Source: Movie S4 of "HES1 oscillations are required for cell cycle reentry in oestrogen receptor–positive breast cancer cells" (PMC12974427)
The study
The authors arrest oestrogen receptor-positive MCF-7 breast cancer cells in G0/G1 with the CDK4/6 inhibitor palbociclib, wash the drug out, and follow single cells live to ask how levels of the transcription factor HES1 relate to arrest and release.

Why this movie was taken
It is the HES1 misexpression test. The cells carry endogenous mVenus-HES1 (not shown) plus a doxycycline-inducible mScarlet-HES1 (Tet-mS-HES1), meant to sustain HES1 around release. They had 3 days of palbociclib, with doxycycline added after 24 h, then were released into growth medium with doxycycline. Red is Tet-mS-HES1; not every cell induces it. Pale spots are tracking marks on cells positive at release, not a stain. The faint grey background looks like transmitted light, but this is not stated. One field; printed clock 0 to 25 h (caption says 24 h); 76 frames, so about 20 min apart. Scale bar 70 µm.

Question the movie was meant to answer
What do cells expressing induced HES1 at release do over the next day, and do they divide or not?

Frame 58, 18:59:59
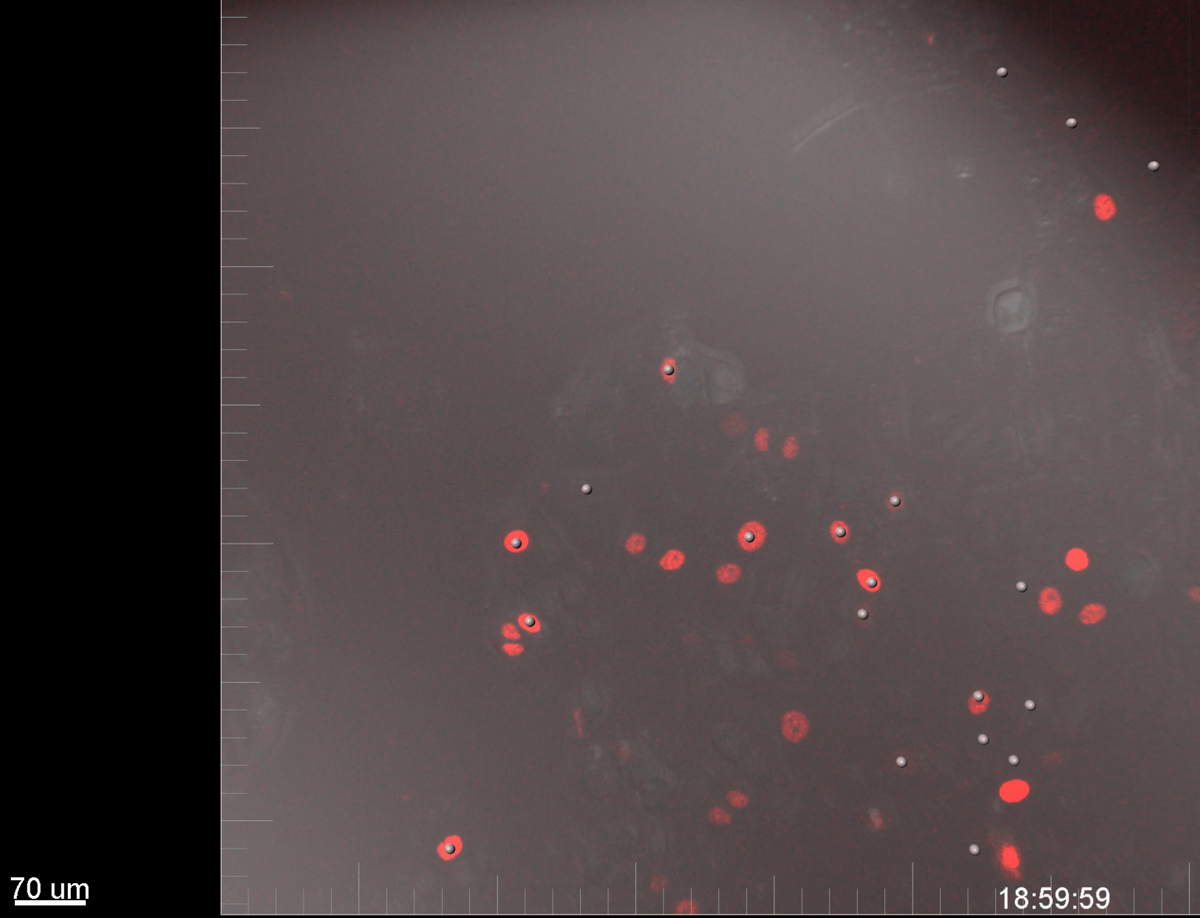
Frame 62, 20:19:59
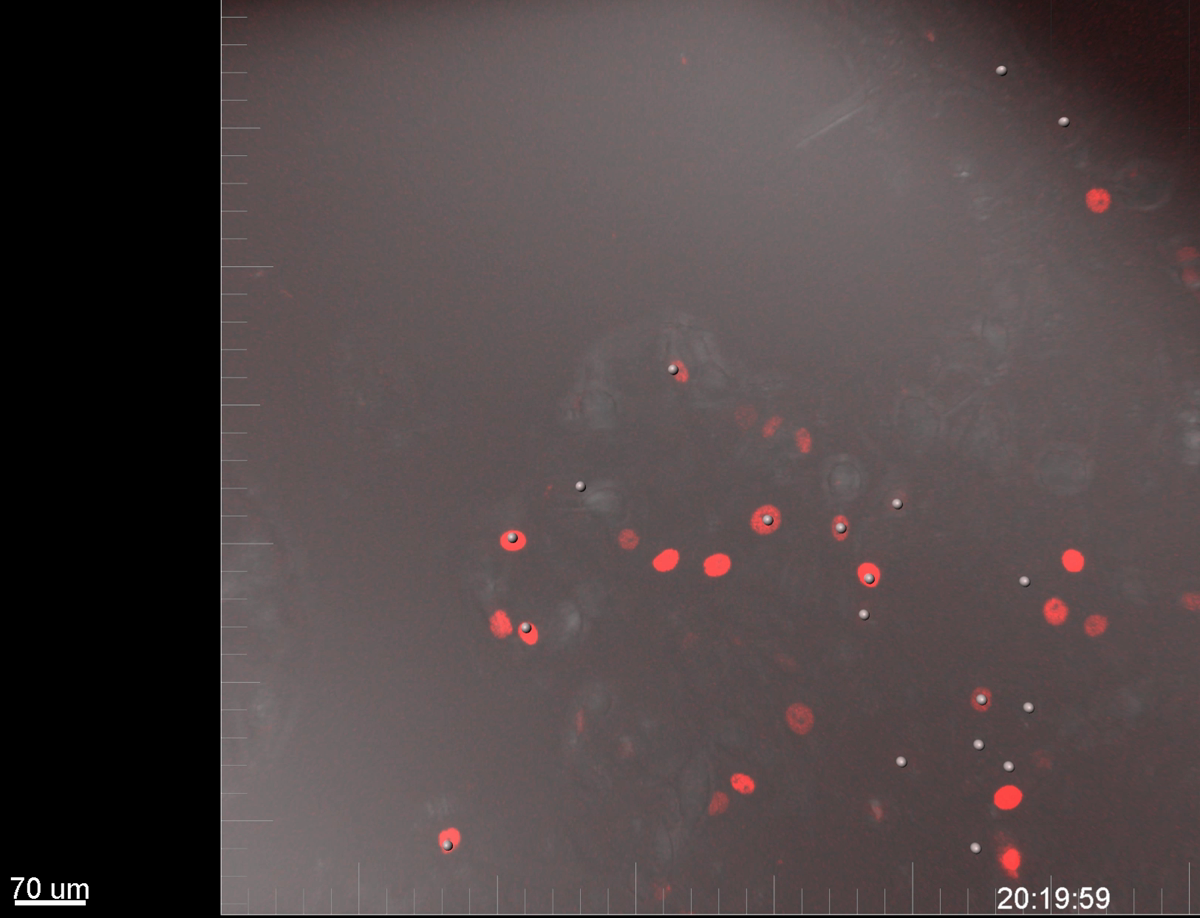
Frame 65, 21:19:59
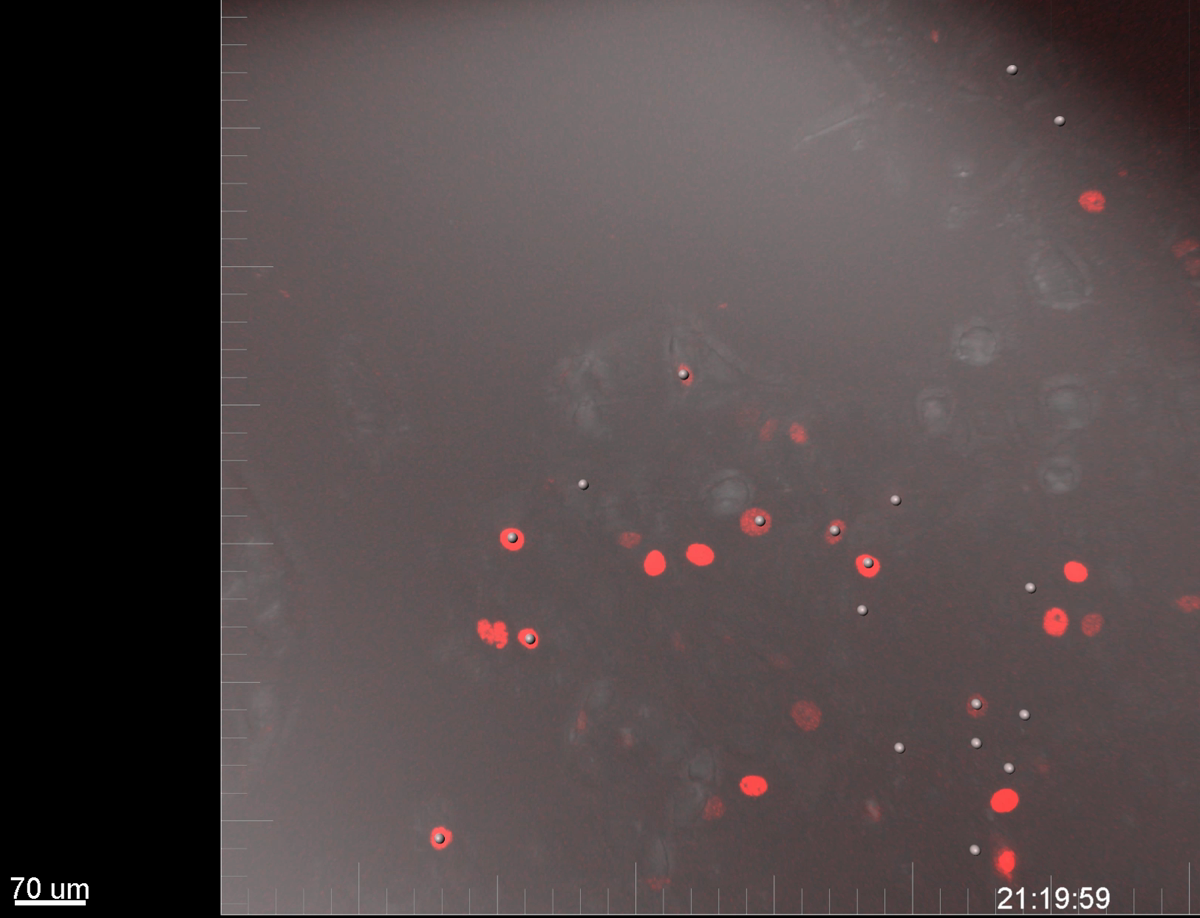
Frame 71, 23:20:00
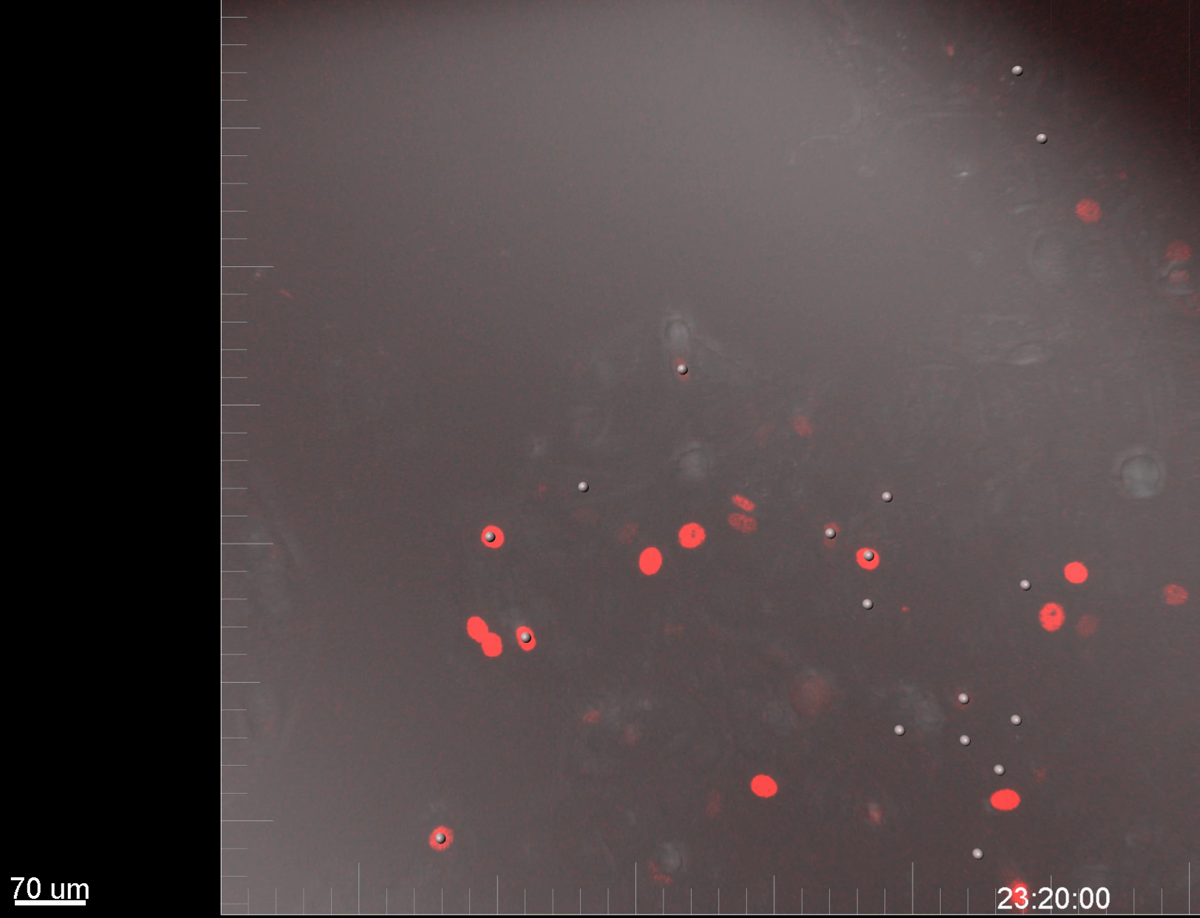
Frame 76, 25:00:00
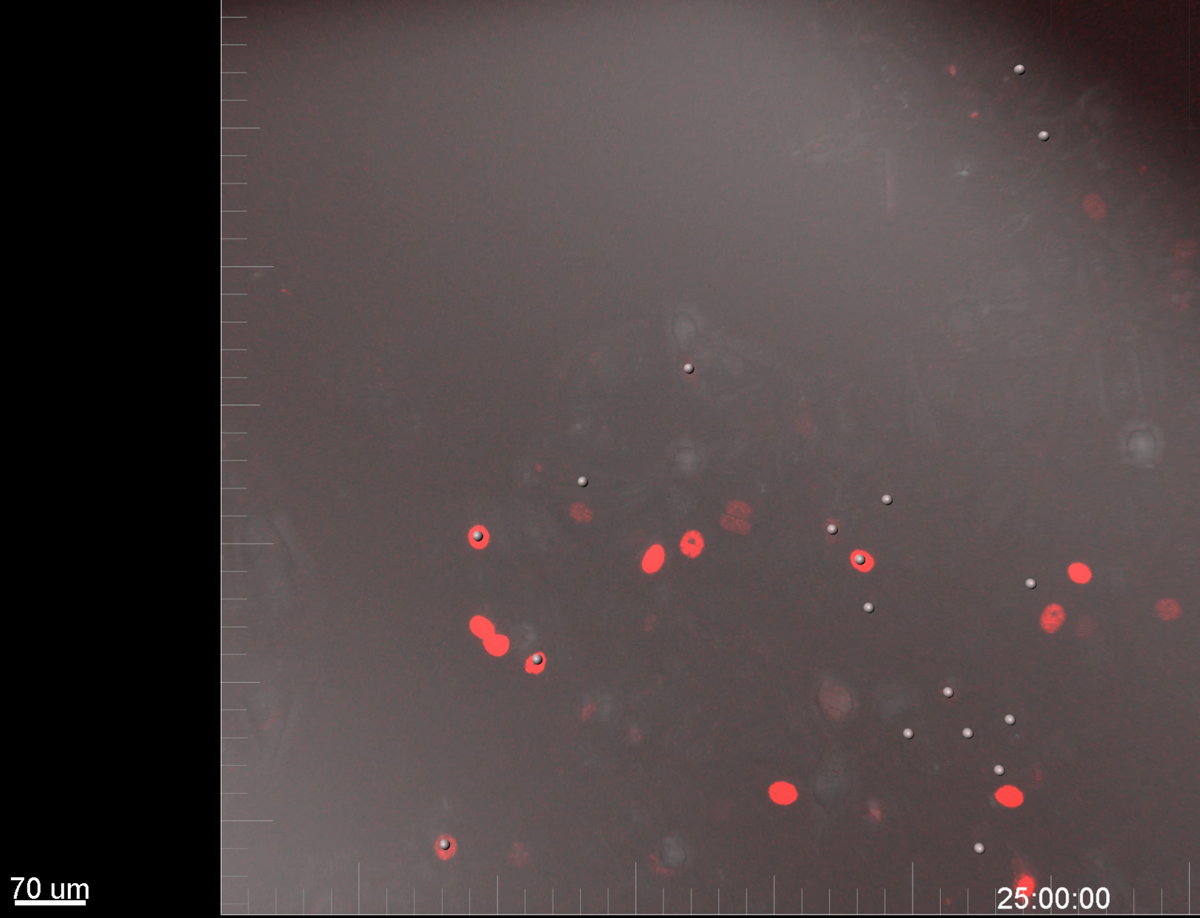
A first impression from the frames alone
Tightly pressed sister nuclei with matched HES1 may be binucleate cells. The lower-left pair forms by 18:40, stays in contact for over six hours, looks clefted near 21:20, and both nuclei stay equally bright. The tracked cell's daughters appear as parallel bars at 22:40, remain almost touching to 25:00, and dim together. In contrast, pairs near the bottom edge and left of centre separate and diverge in HES1. A shared cytoplasm would supply both nuclei with the same translated HES1, which would explain why the touching pairs match. Failed cytokinesis is therefore an alternative to inherited promoter state. Abnormal mitosis after long CDK4/6 inhibition is reported elsewhere. The later tracked pair has had only a little over two hours to separate, and the late-firing cell's daughters did separate, so HES1 alone does not dictate this.

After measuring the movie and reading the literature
Sister nuclei that stay touching keep matching HES1
Two of five newly divided pairs in this movie, and four of sixteen close nuclear pairs in a movie without induced HES1, stayed pressed together with nearly equal HES1, as expected for single cells with two nuclei, although no cell boundary was labelled.

No movie in this study labels the membrane, midbody or DNA, so the decisive test of two nuclei in one cytoplasm cannot be run. What can be tested is whether lasting contact goes with matching HES1.

In the induction movie five cells can be followed through mitosis. In 3 of 5 the sister nuclei move apart and, after a near-equal start, induced HES1 becomes at least two-fold different within 2 h 20 min. In 2 of 5 they stay touching or nearly so and end within about 1.1. The lower-left pair stays within 1.13 through its first 2 h 40 min, then clips on the display, so its later equality says nothing. The central pair was as unequal as 1.39 before converging, and was followed for only 2 h 20 min. Five pairs sort this cleanly by chance one time in ten.

Movie S3, released cells without induction, gives an independent test. Of 16 close, long-lived pairs, the 4 whose spacing is below 0.95 nuclear diameters have median ratios of 1.02-1.04 and rise and fall together (correlation 0.89-0.99). The other 12 are neighbours without that match. The cut-off was chosen after seeing the data. Three of the 4 predate the movie. The fourth seems to come from a mitosis about 12 h into the movie: its nuclei begin 22-29 px apart, draw together to 15 px over about 23 h, and stay within 1.11 while the signal triples and falls. Other divisions nearby make its parentage likely rather than certain.

I therefore think the lower-left pair is probably binucleate (65%) and the central pair possibly so (40%). Against this, stacks were collapsed by maximum projection, ordinary sisters also lie close for a time, two cytoplasmic lobes seem present in the central cell at frame 68, and a late-cut bridge could match protein too.

Cause is untested. Induced HES1 is not needed, since S3 lacks it. Palbociclib release is a candidate because replication stress and micronuclei follow it in MCF7, but S1 yielded no usable baseline and S2 was only glanced at.

The paper's induction figures (6, S11, S12) do not plot sister spacing or matching. S11 shows induced HES1 fluctuating within single cells, so divergence of separated sisters is expected; lasting agreement of touching nuclei is the informative part. Re-entry is scored at envelope breakdown, so unfinished divisions count as divisions, without weakening the paper's conclusion.

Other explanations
1. Two complete daughters packed or stacked: about 25% for A, 45% for B. For: verified S1 and S3 sisters also lie close for one to a few hours before parting, which covers all of B's record; one separated S3 newborn pair stayed close to equal at first, then reached about 1.5. Against for A: duration, and the 12 loosely spaced S3 neighbours that do not match.
2. Daughters joined by an open, late-cut bridge: about 10% A, 15% B. Would also match protein (mouse ES cells). Not testable here.
3. Inherited promoter state with incidental contact: part of rival 1. In the main movie, perfect sorting of 2 matched and 3 unmatched pairs by contact has a 1 in 10 chance. Matching alone is not specific: about 6% of distant S3 pairs (1,200 of 20,601) pass a looser match test.
4. Light spill between touching nuclei raising the match: possible, not measured; unlikely to hide two-fold differences (inference).
5. Clipping: explains A after about 21:40, not f57-65, B, or S3.
6. Induced HES1 causes it: not supported. S3 has such pairs without induction, and 3 of 5 expressing pairs separate.

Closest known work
Nearest opened: PMC8922273 (passages), palbociclib washout in MCF7: replication stress, micronuclei, DNA damage, continued mitotic entry. Same drug and cell line. The passages returned did not show binucleation or protein matching; its nuclear-morphology figure was not viewed.
PMC7594744 (opened by passages): mouse ES sisters joined by bridges exchange cytoplasm and have correlated fates. Same logic, but slow abscission rather than lasting nuclear contact.
Abstract only: PMC12217976 (anaphase bridges and abandoned cytokinesis), PMC4910772 (live imaging of binucleation after nanotubes).
What is left as new: live matching of HES1 in lasting touching nuclei, against divergence in separated sisters, after palbociclib release.

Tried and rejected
Automatic sister detection in S1 and S3 (40 candidates each): median spacing at 6 h 27 and 31 um, but viewing the closest showed neighbours, edge marks and debris, so no baseline rate is claimed. First S3 neighbour analysis gave 33 of 51 touching pairs matched, but many were axis tick marks; rerun with the edges removed. First track frames of a verified S3 newborn pair are unreliable; by frames 20-34 it is 19-26 px apart and drifts to a ratio near 1.5. Transmitted-light stretch found no membrane either way. The cleft near 21:20 is present but not diagnostic. A right-edge trio appears by induction, not a seen mitosis, and was not counted.

